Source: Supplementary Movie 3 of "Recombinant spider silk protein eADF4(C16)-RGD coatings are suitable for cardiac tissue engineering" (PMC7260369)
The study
The authors culture heart cells from 3-day-old rats on coatings of eADF4(C16)-RGD, an engineered spider silk protein carrying an RGD integrin-binding tag, and test attachment, survival, responses to growth stimuli and contractile behaviour. Fibronectin is the comparison coating.

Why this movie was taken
It is an example of the videos used to measure contractile behaviour. Ventricular cardiomyocytes, enriched by pre-plating, attached overnight, then were kept in 0.2% fetal bovine serum (FBS) for 48 h and overnight again in fresh medium before filming. Companion movies show 10% FBS and fibronectin. Single grey transmitted-light view; no fluorescent marker is described. The paper describes 10-second recordings; no clock or scale bar is shown.

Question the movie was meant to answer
Do cells on this coating in low serum contract, and if so where, how often, how regularly and how fast, and are different parts of the field in step?

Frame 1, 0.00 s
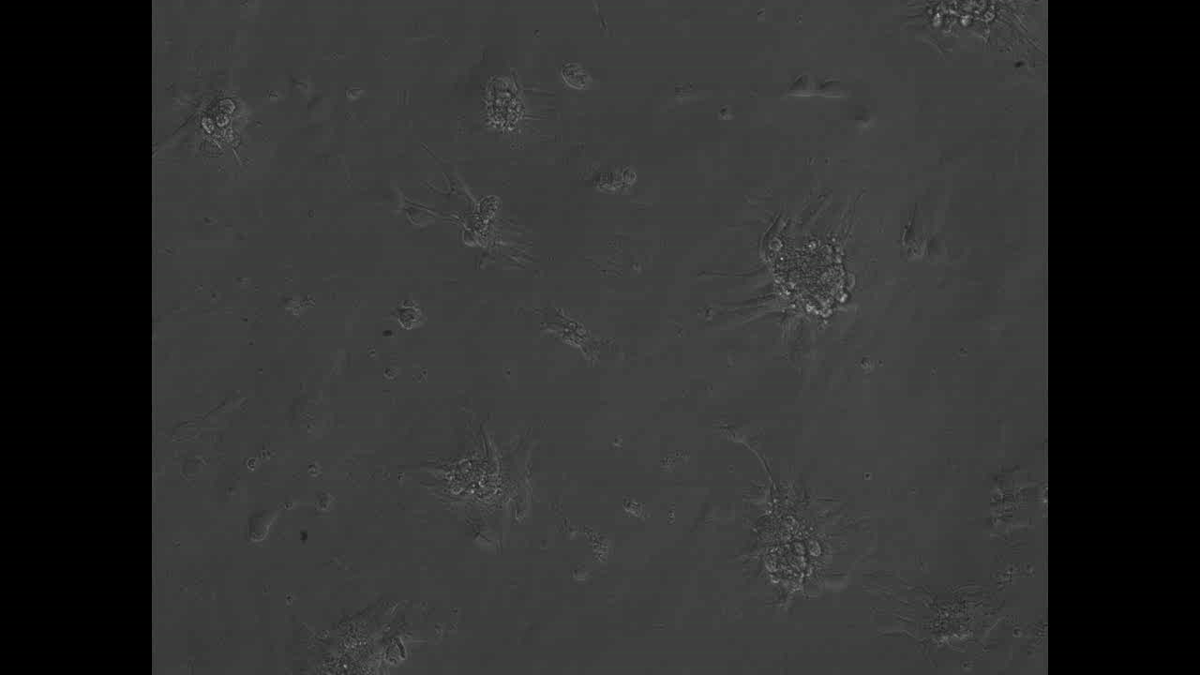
Neonatal rat ventricular cardiomyocytes are held here on spider silk whose RGD tag their integrins can grip, so that force from the sarcomeres can reach the coating through focal adhesions. In such cells generally, a spontaneous depolarisation opens L-type calcium channels, calcium triggers further release from the sarcoplasmic reticulum, myofilaments shorten, and SERCA and sodium-calcium exchange then clear the calcium so the cell relaxes. Gap junctions pass the depolarisation between touching cells, so a connected group should beat as one, while isolated groups should keep their own pacemakers and rhythms. The recording tests which of these holds on the silk; whether these cells had low or full serum is not certain from the movie itself.

The cells have gathered into compact islands of rounded, refractile cells rather than a continuous sheet. Splayed processes radiate from the larger islands onto the coating, showing that they are attached and spread at their edges; one island sends a long, thin process outward. Very faint flat cells seem to lie between some islands, probably non-muscle cells that survived pre-plating, and they could couple islands weakly. Small round bodies are probably poorly attached or dying cells. A single frame cannot show whether any island is contracting or at rest, so this shape should not be taken as the resting one.

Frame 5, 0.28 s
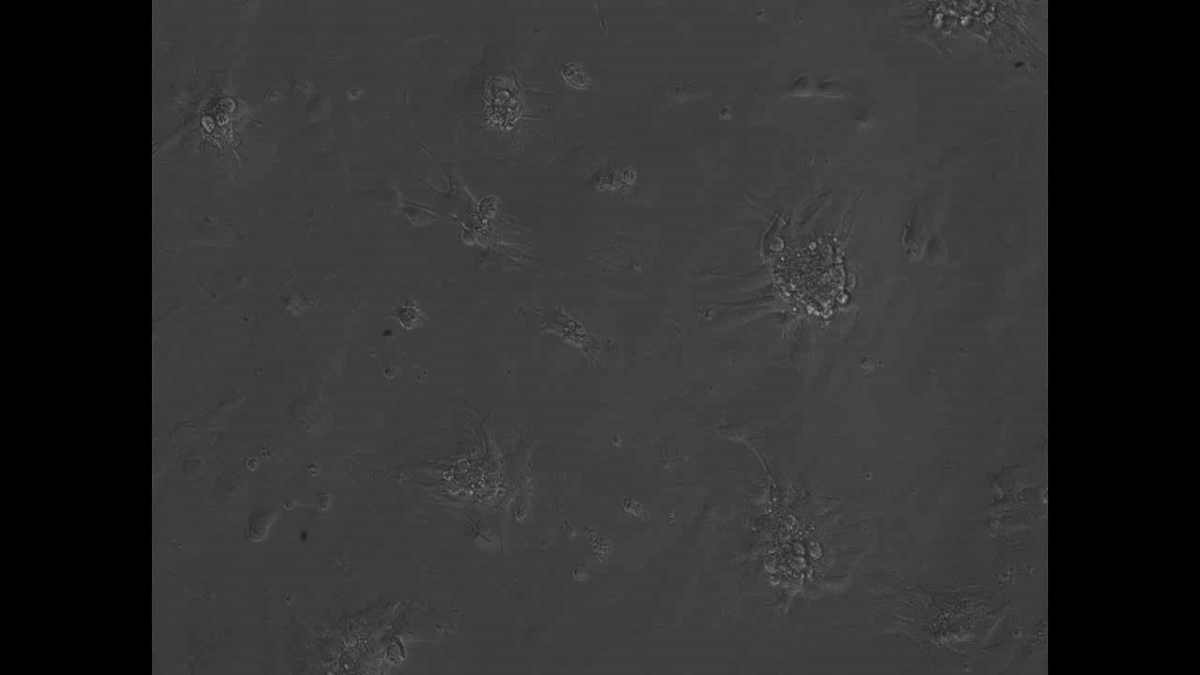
The cardiomyocyte islands are relaxing from a beat that was already under way when the recording began. The largest island is most contracted at about 0.07 s, and by 0.28 s its edge cells have slid most of the way back outward, with roughly a quarter of the displacement left. The island with the long process and the fan-shaped island are slightly further along, with about a seventh left, and smaller groups across the field relax in the same interval. The dim surroundings mainly sharpen as the video settles, which is not cell movement.

This outward recoil would fit falling cytosolic calcium: in heart cells SERCA and sodium-calcium exchange remove it, cross-bridges detach, and elastic parts of the cells and their anchored processes restore the resting shape. The movie shows only the movement, not the calcium. Because several separate islands relax almost together, they may share one rhythm, but the end of a single beat cannot yet exclude coincidence.

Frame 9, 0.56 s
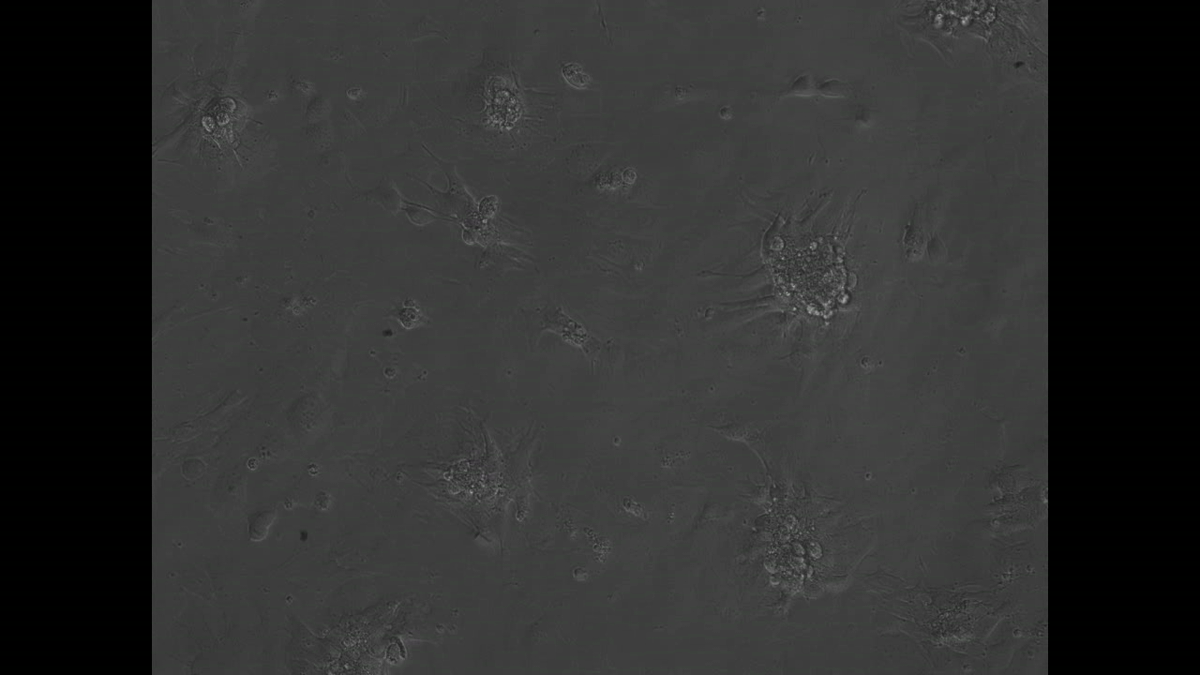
The cardiomyocyte islands finish relaxing and settle into diastole. The last of the outward recoil is over by about 0.4 s, the largest island trailing the others slightly, and by 0.56 s the rounded cells of both large islands and the spread edge of the fan-shaped island have stopped moving. The long, thin process has also eased back from the island, so the tension put on it by the beat has fallen.

Complete recoil within about half a second means that the contraction was reversible and that the islands kept their grip on the silk. In heart cells at this stage calcium is back near its resting level and the myofilaments are disengaged, while the fastest pacemaking cells drift toward threshold through inward currents and spontaneous calcium release. Which cells pace these islands cannot be seen. All beating groups rest at the same time, which would be unlikely if each kept an independent rhythm, but the next beat is needed to show whether they also start together.

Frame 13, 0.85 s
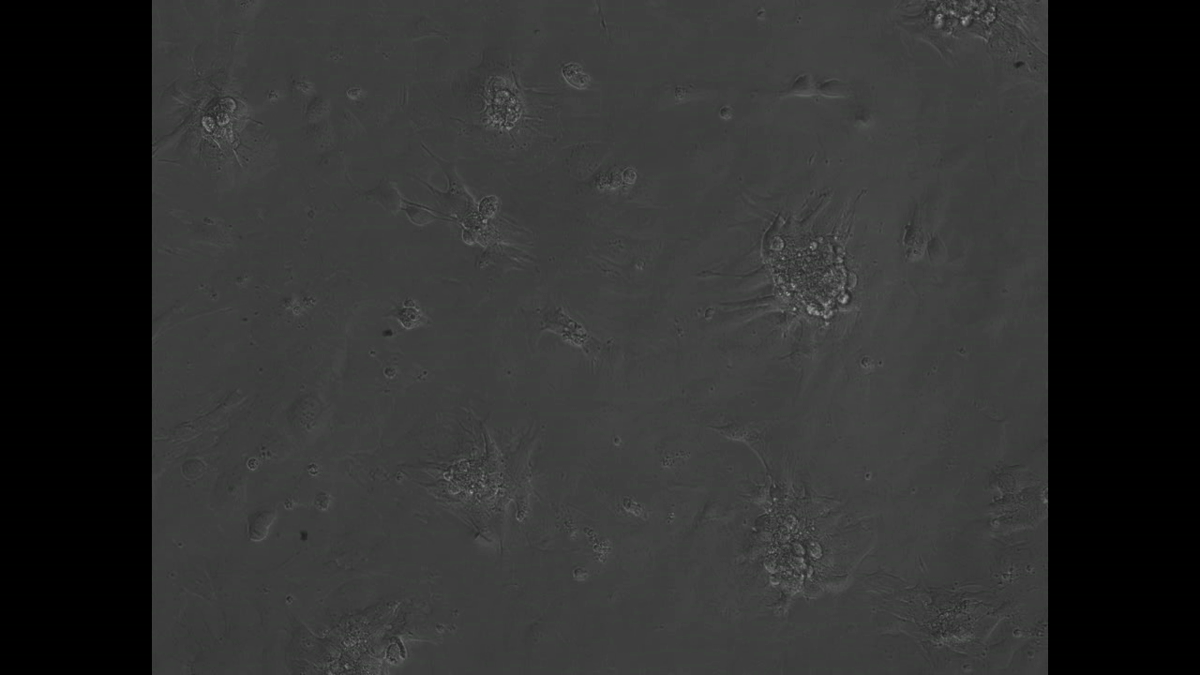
The cardiomyocyte islands stay in diastole. Both large islands, the fan-shaped island and the smaller groups hold a steady shape between 0.56 and 0.85 s, and the processes keep their length on the silk. Slight changes of fine texture in the dim surroundings come without movement and do not count as contraction.

At this stage the working cells are probably polarised, with low cytosolic calcium, while a pacemaking cell or group depolarises slowly toward threshold. No island fires early, so no second pacemaker is visible breaking into the pause. That favours one leading site, or several pacemakers tightly locked together, over islands that each keep their own time. The rounded, compact islands keep the same outline at rest, so they hold no visible residual shortening between beats.

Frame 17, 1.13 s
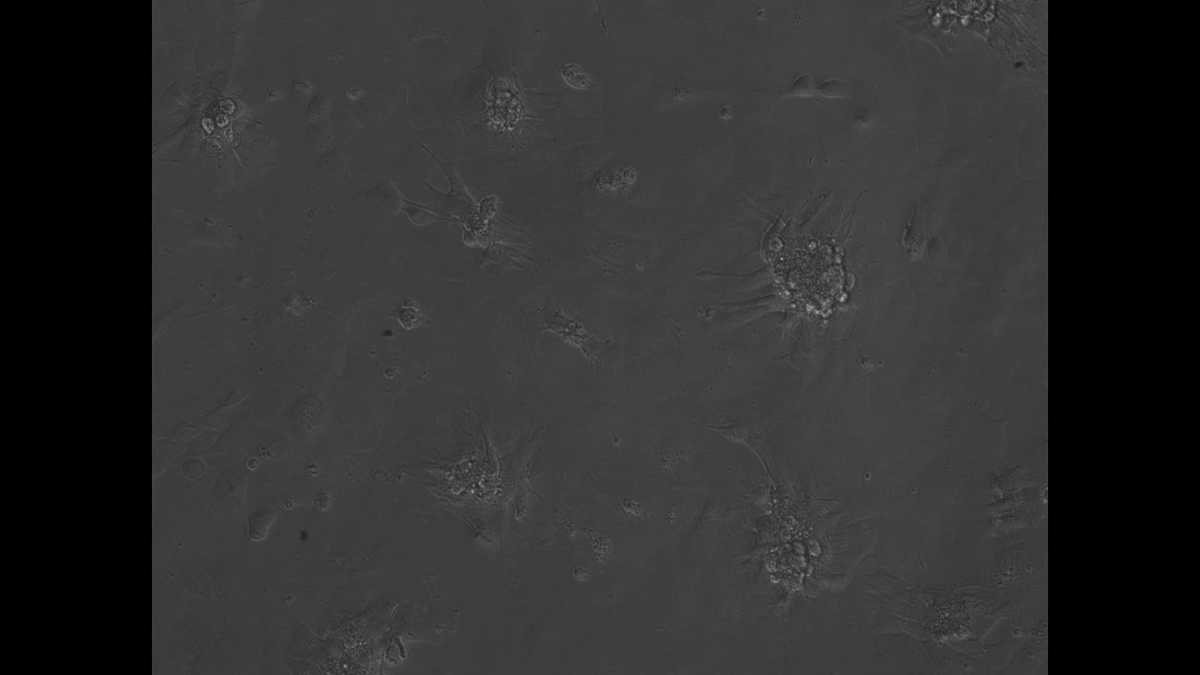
The islands fire the next beat, and they do so nearly together. Diastole lasts until about 1.0 s; between 0.99 and 1.06 s the cells start to move, and by 1.13 s the contraction is near its peak. In the largest island the edge cells are drawn inward by about 2% of the island's width. In the fan-shaped island the two sides come about 4% closer to each other, and in the island with the long process the rounded cells are pulled toward its centre. The outer ends of the largest island's processes stay almost still, so the shortening stretches the span between core and anchor.

This inward pull would fit a calcium transient shortening the myofilaments against integrin anchorage on the RGD silk. The cycle from the previous contraction is about 1.1 s. Smaller groups join within the same one or two frames, and loose bodies on the coating do not move, so this is neither stage motion nor compression. Separate islands starting within about 0.07 s for a second beat makes chance less likely and coupling more likely, though the route is not visible.

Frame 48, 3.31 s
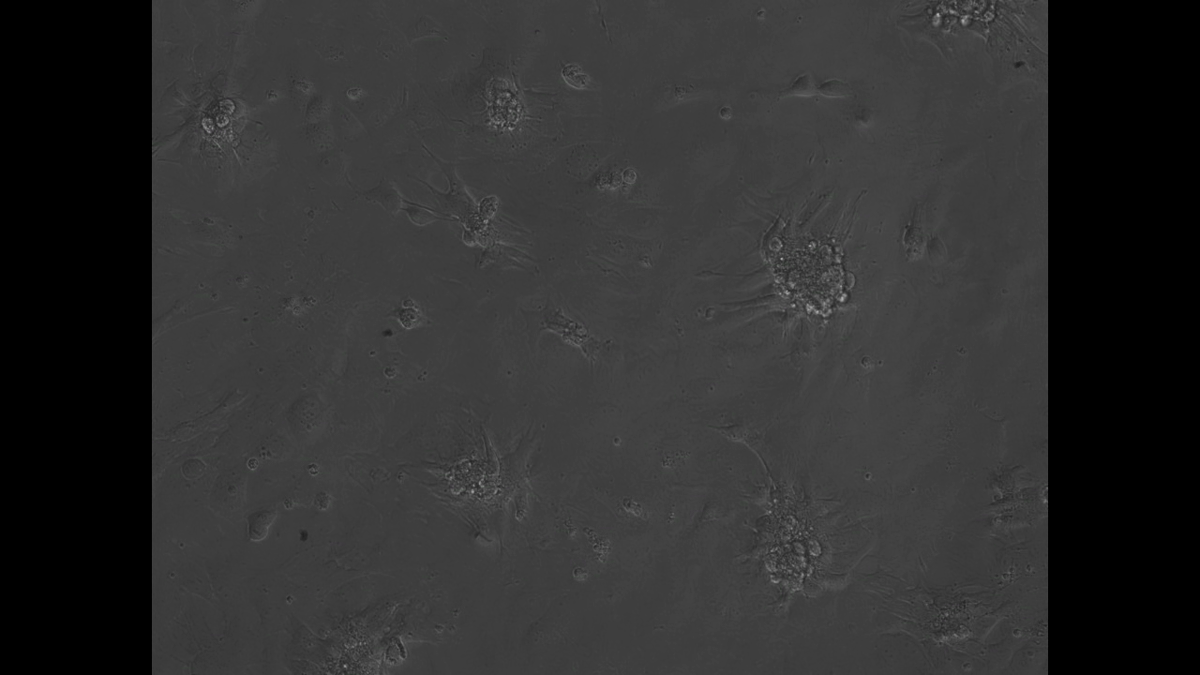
The cardiomyocyte islands keep a regular beat. After the contraction at 1.13 s they are relaxed again by about 1.5 s, contract a second time from about 2.1 s with a peak near 2.25 s, relax by about 2.5 s, rest, and are at the peak of the following contraction at 3.31 s. The compact shape at 3.31 s therefore matches that at 1.13 s because both are the same phase of the cycle. The intervals are 1.07-1.09 s, about 55 beats per minute.

Both large islands, the fan-shaped island and most smaller groups take part in every beat. The order also repeats: the island with the long process contracts about 0.04 s before the largest island, less than one frame but in the same direction each time. A fixed small delay is what a shared impulse travelling between islands would give. In other cultures each fibroblast placed between two cardiomyocytes adds a few milliseconds of delay (PMC3123623), so several bridging cells could account for it, but no bridge is shown conducting here. Amplitude does not fall from beat to beat, so the attachment to the silk bears repeated loading.

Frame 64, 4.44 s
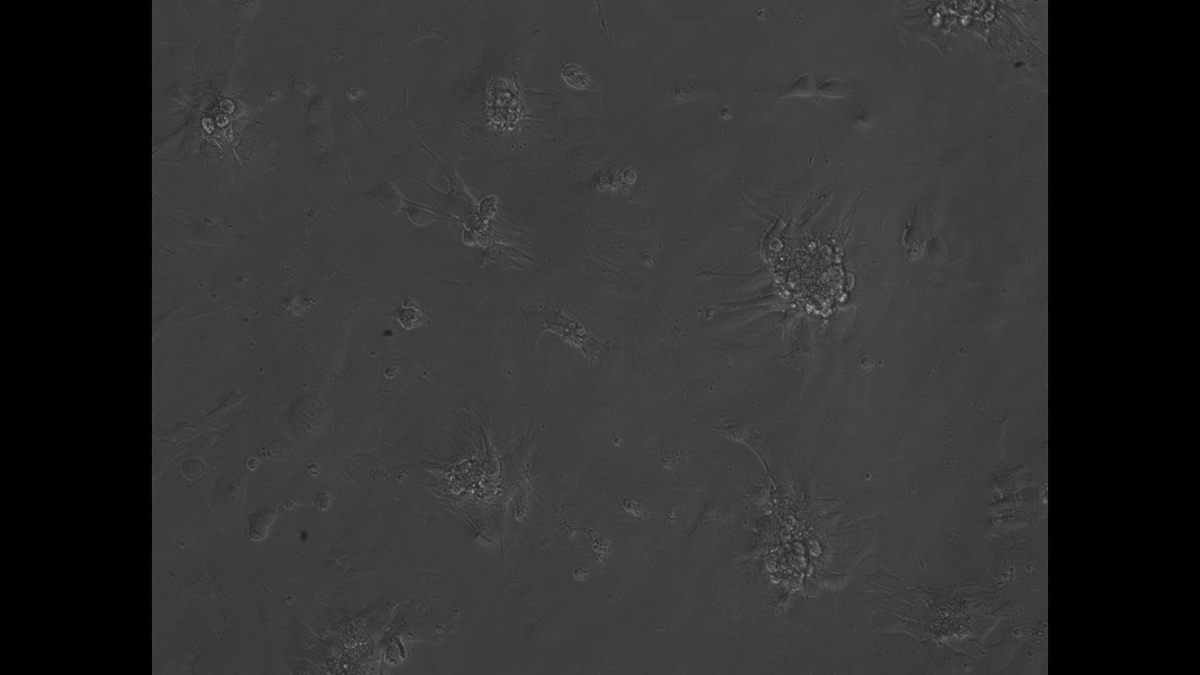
The islands complete one more cycle: they relax from the peak at 3.31 s by about 3.6 s, rest for roughly 0.7 s, start to contract near 4.25 s and are at peak again at 4.44 s. The interval is about 1.1 s, so the rhythm is holding.

The long, thin process is part of the beat. It shifts sideways and toward the island in each contraction and returns, and the small spread sheet at its far end also moves inward, toward the process, instead of holding still. That sheet moves in time with its island to within about 0.01 s. It is therefore not a fixed anchor: either the shortening island pulls it, or it is a thin cardiomyocyte joined through the process and excited with the island. Its opposite sides converge on its own middle, which makes contraction of its own the likelier reading. If so, the process could carry current as well as force, but only a muscle marker or calcium imaging would show that.

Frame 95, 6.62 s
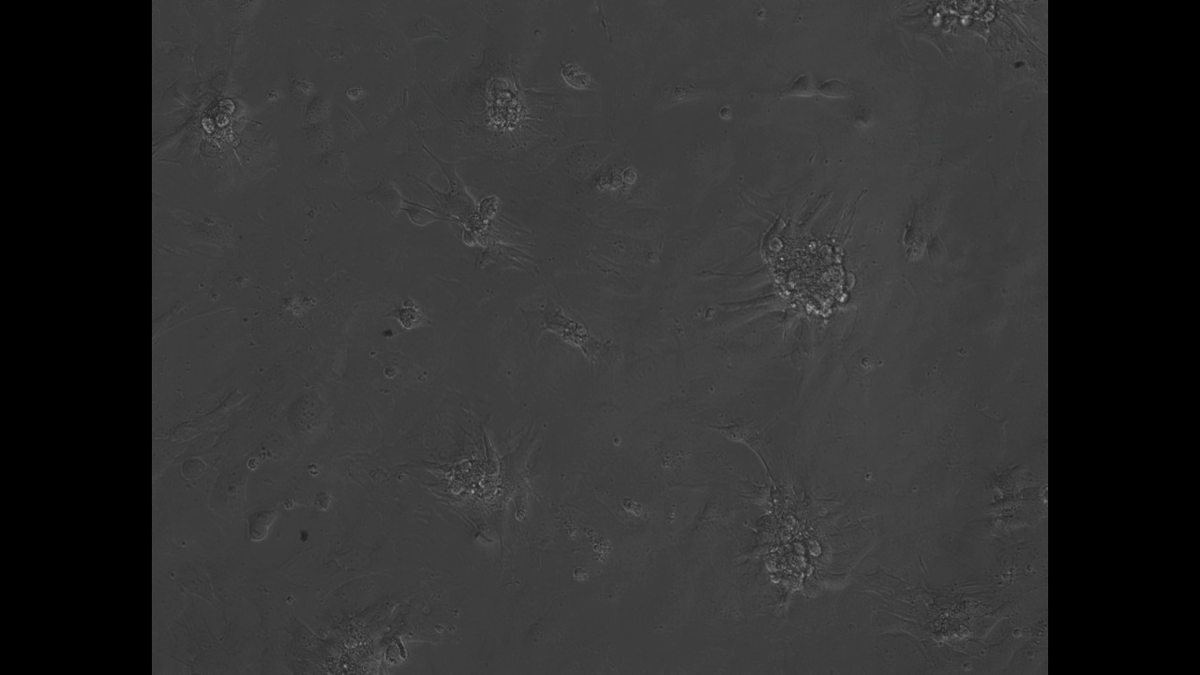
The islands beat twice more, starting near 5.4 and 6.5 s, and the second of these contractions is at its peak at 6.62 s. The intervals are now about 1.09-1.12 s, against 1.07-1.09 s early in the recording, so the rate eases only slightly and stays near 54-55 per minute. Each contraction is the same size as the last within a few per cent, with no dropped, extra or alternating beat.

Such steadiness fits a stable pacemaker and calcium stores that refill fully in each diastole. Nearly all the cell groups that look muscular follow it one to one. A few do not: one small group of rounded cells near the largest island shows no movement at all in any beat, so its cells may be non-muscle, dying or uncoupled. The faint flat cells between islands show no clear movement of their own either. They could still be electrical bridges, since in other work non-contracting fibroblasts let cardiomyocytes keep time with each other (PMC3123623), but here that remains a guess.

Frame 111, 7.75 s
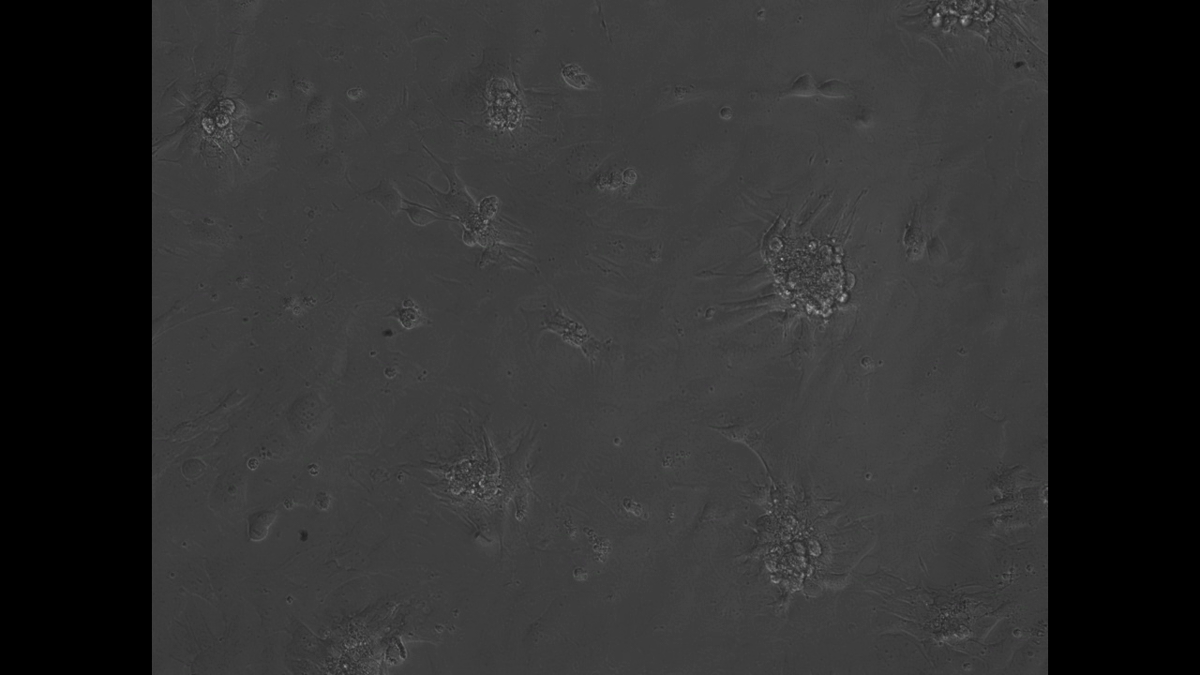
The islands relax from the 6.62 s contraction, rest, and beat again from about 7.6 s, so that they are once more near peak at 7.75 s. The interval is about 1.1 s and every large island takes part.

The shape of the beat is also stable. Shortening takes about 0.11 s from a tenth to nine tenths of its size, relaxation about 0.19 s, and the whole movement lasts about 0.4 s, leaving roughly 0.7 s of rest. Relaxation being slower than shortening is usual in heart muscle, where calcium is released abruptly but must be pumped and exchanged away more slowly. Contraction is seen in only a few frames, so the fast phase may be somewhat quicker than measured. The islands return to the same outline each time, with no slip on the silk, so their adhesions and elastic recoil balance the load of each beat.

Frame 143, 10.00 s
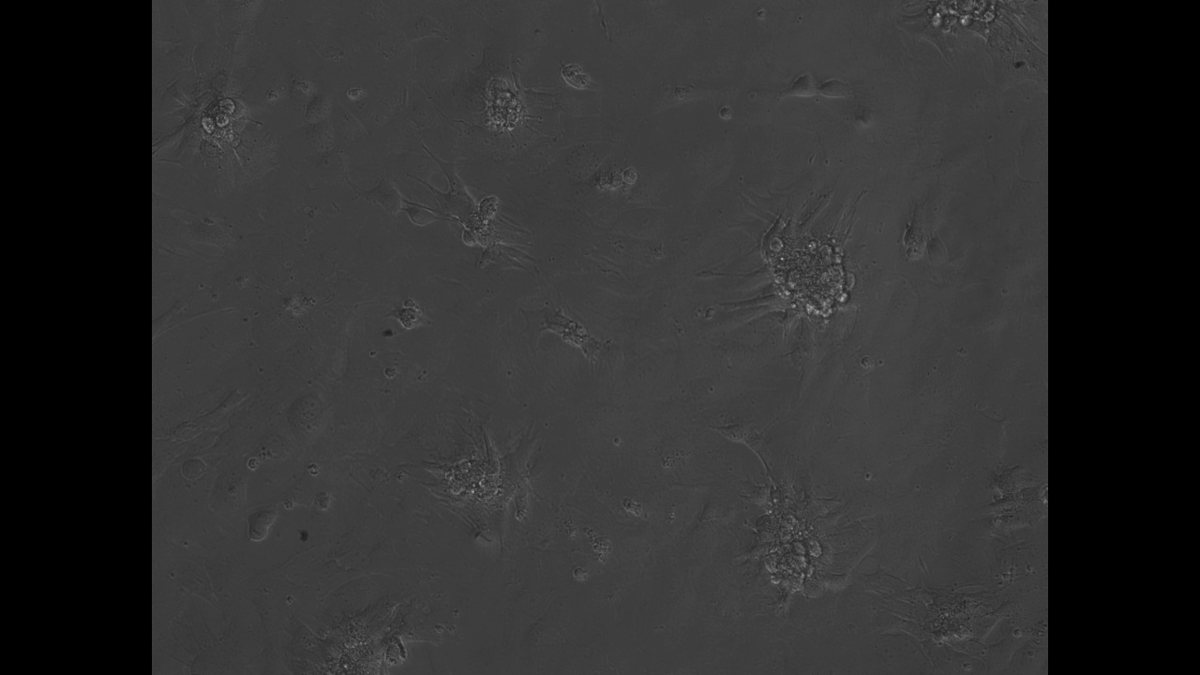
The islands end the recording still beating: after 7.75 s they relax, contract again from about 8.7 s, rest, and start the last beat near 9.8 s, so that at 10.00 s the largest island is at its peak while the island with the long process is just beginning to relax. Ten contractions fall in the 10 s, counting the first one already under way. The mean interval is 1.10 s, about 55 per minute, and it varies by only 0.01-0.02 s.

The field works as one unit: all the beating groups contract within about 0.05 s of each other, and in an order that repeats, with the island carrying the long process among the earliest and the largest island and the one at the edge of the field beyond it the latest. That is far tighter than independent pacemakers could keep by chance, so the islands are coupled, most simply by current passing through cells between them. The attachments to the silk last through every beat. A contraction velocity cannot be given without a scale, and neither serum nor the coating can be named as the cause of this rate from one field.

